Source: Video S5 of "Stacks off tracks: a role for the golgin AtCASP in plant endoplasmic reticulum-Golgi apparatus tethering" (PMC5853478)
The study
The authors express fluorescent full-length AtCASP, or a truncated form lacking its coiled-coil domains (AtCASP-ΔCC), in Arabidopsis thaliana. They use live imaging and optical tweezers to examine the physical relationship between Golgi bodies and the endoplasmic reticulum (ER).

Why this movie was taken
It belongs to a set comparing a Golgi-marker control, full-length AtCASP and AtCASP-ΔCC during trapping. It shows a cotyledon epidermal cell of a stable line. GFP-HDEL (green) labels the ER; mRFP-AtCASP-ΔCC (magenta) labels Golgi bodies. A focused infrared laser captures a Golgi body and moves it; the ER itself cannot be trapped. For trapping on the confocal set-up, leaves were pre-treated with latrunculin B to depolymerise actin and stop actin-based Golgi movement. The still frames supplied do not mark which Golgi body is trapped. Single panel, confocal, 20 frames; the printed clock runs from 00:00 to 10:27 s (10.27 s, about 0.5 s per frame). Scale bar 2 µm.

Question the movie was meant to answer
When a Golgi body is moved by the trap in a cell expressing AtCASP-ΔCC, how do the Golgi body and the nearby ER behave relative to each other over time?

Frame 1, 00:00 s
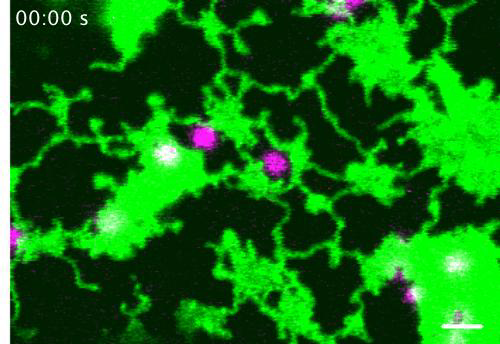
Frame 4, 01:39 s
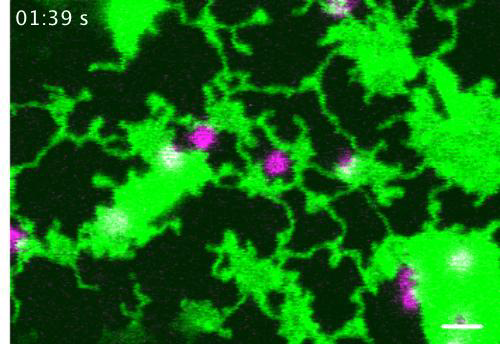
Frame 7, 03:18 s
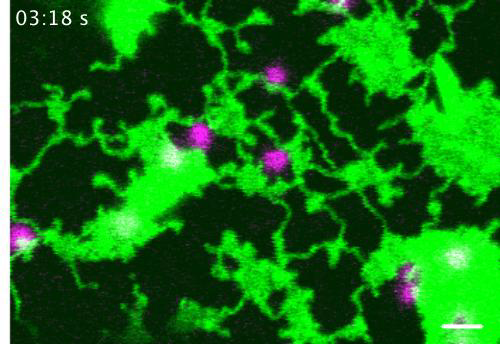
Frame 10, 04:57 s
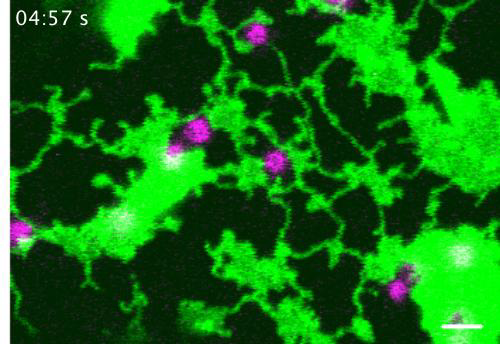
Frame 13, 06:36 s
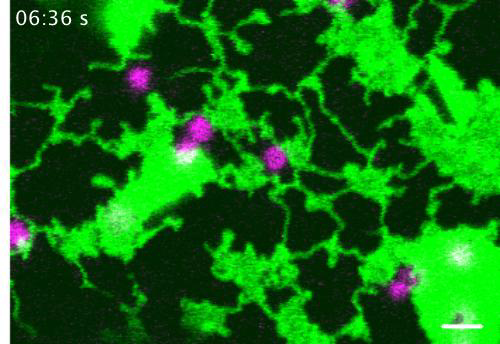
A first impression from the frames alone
An untrapped Golgi pair appears to turn around itself through well over a right angle while staying together. Seen: one body starts below and toward the sheet from the other. The pair lies roughly along the sheet edge by frame 4. By frames 10-13 the brighter member has swung outward, away from the sheet. By frames 17-20 the axis is nearly across the edge. By eye the turn is about 150 degrees in 10 s and mostly in one direction, with the two remaining about one body diameter apart. The notes do not report it. Inference: the two stacks may be linked and pivot as a unit, or one dumbbell-shaped or dividing stack may tumble. Actin is depolymerised, so ER surface flow, tension change after the first tubule was pulled from this same sheet, or thermal motion could drive it. The two members also change relative brightness, so identity exchange or motion in depth is a real caveat.

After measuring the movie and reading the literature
Two touching plant Golgi bodies turn half around
In one of two Golgi pairs measured in one movie, two bodies not held by the laser stayed side by side and turned about 147 degrees around a nearly fixed midpoint; the cause is untested.

Plant Golgi bodies are separate stacks that sit on the endoplasmic reticulum (ER). Here actin had been removed with latrunculin and one body was dragged with a laser. The first reader noticed that two bodies left behind, at the notch of the ER sheet where the dragged body began, seemed to turn around each other.

What could not be tested comes first: there is no z-stack, no untrapped control, no measured control-line pair and no secure frame interval. The cause is therefore open.

The turn itself is there, in 1 of 2 pairs measured in this movie. The pair is the lower-right one. Fitting two spots per frame gives an axis that swings 147 degrees clockwise on a path of 166 degrees. Spacing averages 21 pixels, roughly 1 um, and the midpoint shifts about 3 pixels while each body shifts 25-28. The brighter body stays the brighter and narrower one, and a swap would need much larger jumps. Drift is under 0.3 pixel and nearby ER patches shift at most 1.4. The by-eye 150 degrees was accurate. The rate is not secure: the clock steps by 33 and rolls over at 60, so the series may last 6.3 s or 10.5 min (inference from the digits).

Evidence on cause is mixed. The second pair turns 51 degrees the other way, with unrelated steps, so the field does not rotate. Eight axes in S1, S2 and S4 turn only 7-46 degrees net. Most of the turn comes after frame 8, when the dragged body is far away, which speaks against a direct pull. But both pairs are more persistent than a coin-flip walk (p about 0.002-0.004 and 0.025), and the turning pair's relative displacement exceeds what isolated bodies in the same cell would give. Plain Brownian motion fits poorly, although the pair was chosen because it turned. I narrowly favour loosely held neighbours rearranging along an ER rim (about 50%) over a push from ER flow or tension (about 33%). A single dividing stack is unlikely because gaps open; a third stack or motion in depth is not excluded.

The paper does not describe this. Figure 5c,g tracks only the trapped body and tubule tip; the text reports clustering and joint trapping. Residual random motion without a cytoskeleton is known for ER exit sites in this tissue. What remains new is one clear turn by one pair, with its mechanism untested.

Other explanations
1. A directed push: ER relaxation, tension or local flow, perhaps after the trap pulled a body and tubule from the same notch. About 33%. For: location; persistence in both S5 pairs; larger displacement than isolated bodies; the ER outline at the notch changes. Against: the turn is slow just after the pull and faster later; nearby ER patches shift <=1.4 px. The outline also changes simply because the bodies exclude lumen, so cause and effect cannot be separated.
2. One dumbbell-shaped or dividing stack tumbling. About 7%. For: contact, common midpoint. Against: spacing varies 17-30 px, with gaps in frames 1, 8 and 20; unequal widths.
3. Motion in depth or a third stack mimicking part of the turn. About 9%. For: dim spot broad, sometimes ring-like or two-lobed; single plane. Against: the bright spot itself moves continuously from lower right to upper left of its partner.
4. Identity swap, drift or tracking artefact. About 1%.
A role for AtCASP-delta-CC cuts across these and is untested: no large turn in S1 or S2 (same construct), and no control pair was measured.

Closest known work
PMC5853478 (source, opened) is nearest. Same: this movie; Golgi clusters, chains and joint trapping. Differs: no pair axis, rotation or tracking of untrapped bodies.
PMC7322076 (opened at keyword passages): Arabidopsis cotyledons with latrunculin B plus oryzalin; directed movements stop, free ER exit sites still move randomly and reach Golgi stacks. Same: residual motion at ER cavities without cytoskeleton. Differs: exit sites, not Golgi pairs; no rotation passage returned.
PMC4809892 (opened at passages): optical-tweezer review; trapped Golgi remodel ER; no rotation passage returned.
PMC7094074 (not opened, search snippet): some Brownian motion of ER junctions after latrunculin B.
PMC5853868 (not opened): commentary on the source.
Left as new: one measured large turn of one untrapped Golgi pair.

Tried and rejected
Wrong pair measured first (upper left, 51 deg): kept as comparison. Drift, duplicated frames, ER bleed-through and identity swap: rejected. Whole-field rotation: rejected, the two pairs turn oppositely. The same fits in S1, S2 and S4 found no comparable turn and recovered the S5 turn. Unbiased Brownian motion as a full account: not well supported. Converting to deg/s or to a calculated thermal rate: dropped because the frame interval is uncertain. Six literature searches returned no report of Golgi pairs rotating; they match open-access titles and abstracts only.

